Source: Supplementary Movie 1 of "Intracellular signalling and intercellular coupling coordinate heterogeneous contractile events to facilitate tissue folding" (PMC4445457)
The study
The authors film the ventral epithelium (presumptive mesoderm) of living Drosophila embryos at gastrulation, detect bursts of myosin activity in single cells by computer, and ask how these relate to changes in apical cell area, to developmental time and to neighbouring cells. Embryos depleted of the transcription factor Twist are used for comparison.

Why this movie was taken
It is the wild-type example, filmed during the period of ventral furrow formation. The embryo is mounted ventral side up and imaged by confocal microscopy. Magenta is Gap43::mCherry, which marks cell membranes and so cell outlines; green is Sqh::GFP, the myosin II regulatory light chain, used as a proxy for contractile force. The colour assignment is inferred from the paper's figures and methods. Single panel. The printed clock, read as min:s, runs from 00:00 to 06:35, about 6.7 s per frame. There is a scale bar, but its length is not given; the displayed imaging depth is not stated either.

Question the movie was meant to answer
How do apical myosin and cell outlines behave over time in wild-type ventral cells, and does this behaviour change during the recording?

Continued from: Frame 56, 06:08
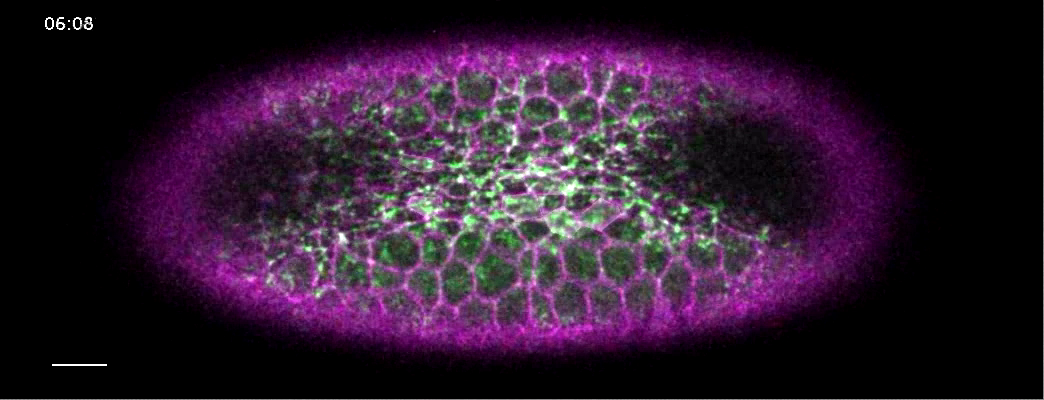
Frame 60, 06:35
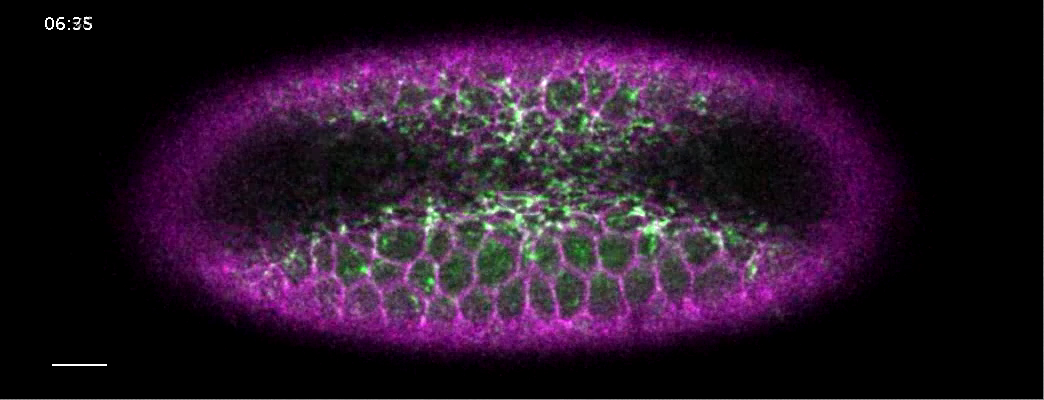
The ventral sheet is now bending inward. Midline apices that were in focus at 06:08 lose Gap43::mCherry and Sqh::GFP together, most steeply from 06:21, and the dark zones at both ends extend toward each other along the midline. Joint loss of both markers fits apices sinking below the imaged depth better than myosin disassembly, so this is probably the early ventral furrow, though one plane cannot give its depth. Flanking cells on both sides move inward with most apices still broad, so they are probably being pulled.

Sqh::GFP stays strong along the trough's borders, especially as head-to-tail lines spanning several cells on one side. The few faintly marked cells drop to one by 06:28; it keeps its myosin and narrows mainly across the embryo. Faint marking thus outlasts the strong flags, whose loss still cannot date the end of pulsing. Across the movie, scattered bursts gave way to clustered contraction, persistent myosin and tissue folding.

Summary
Ventral cells fold the presumptive mesoderm by gathering myosin II on the apical actin mesh and pulling on adherens junctions. Other work places Fog, T48 and RhoA signalling upstream; this movie shows only myosin and membranes. At 00:00 the apices were broad, with little concentrated Sqh::GFP. Scattered bursts, probably marked by the authors' detection mask, appeared by 00:53. From 01:20 to 04:34 activity formed clusters, with cells joining and leaving and some firing repeatedly. From about 02:14 some cells stayed smaller after bursts, often retaining medial myosin, while others stayed broad. Clusters merged into a midline patch by 04:54. After 05:21 the strong flags declined while Sqh::GFP persisted, and by 06:08 it formed lines across several cells as central apices narrowed across the embryo. Flanking cells were already drifting inward before 05:00 and moved faster from 06:08, as midline apices left the imaged depth, probably into the early furrow.

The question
The movie answers largely. Myosin is diffuse over broad apices at 00:00; by 02:40 eleven cells are strongly and about fourteen faintly flagged, in small groups; they join into one patch by 04:54, and by 06:35 strong myosin borders a probable furrow. Mean apical area of the tracked ventral cells fell about 7% by 03:00, 29% by 04:54 and 45% by 05:41, while apices went from equal-sided to about 1.4 times longer head to tail. Bursts differ in outcome: after strongly filled ones apices were typically about a fifth smaller, after faintly filled ones only about 3% smaller, and this gap held early, midway and late. Fill strength therefore probably marks retained versus unretained constriction, though the authors' definition was not checked. The Twist-depleted embryo shows fewer strong fills and no merging patch or furrow. Strong newcomers bordered a strong cell in 59 of 76 cases, against about 50 expected if newcomers were drawn at random from the inactive tracked cells. This is a modest excess that closeness to the midline could partly explain, so coupling is not proven. Myosin becomes more persistent, but the final loss of flags cannot date the end of pulsing, since the Twist-depleted recording ends the same way.

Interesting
First, medial foci often preceded flags, but some had a history: the cell flagged at 04:41 had fired from 03:27 to 04:07 and kept its foci in between with little area change. Residual myosin may hold one step and supply the next, rather than being newly stored. I am moderately confident. Align Sqh::GFP and area traces to flag onset and end, then cut the mesh by laser to measure tension.

Second, some weakly labelled cells narrowed beside active ones, including a thin strip at 05:41. Neighbours may deform them passively, although missed myosin at another depth is possible. Confidence is low to moderate. Inhibit RhoA optogenetically in single cells and see whether they still narrow.

Third, the sheet darkened towards both ends before the centre: one end by 04:54, both extensively by 06:35, with central myosin still in view. Folding might begin earlier there, but embryo curvature could take the ends out of the plane first. The pattern is clear, its cause uncertain. Volumetric or light-sheet imaging could track apical depth along the midline.

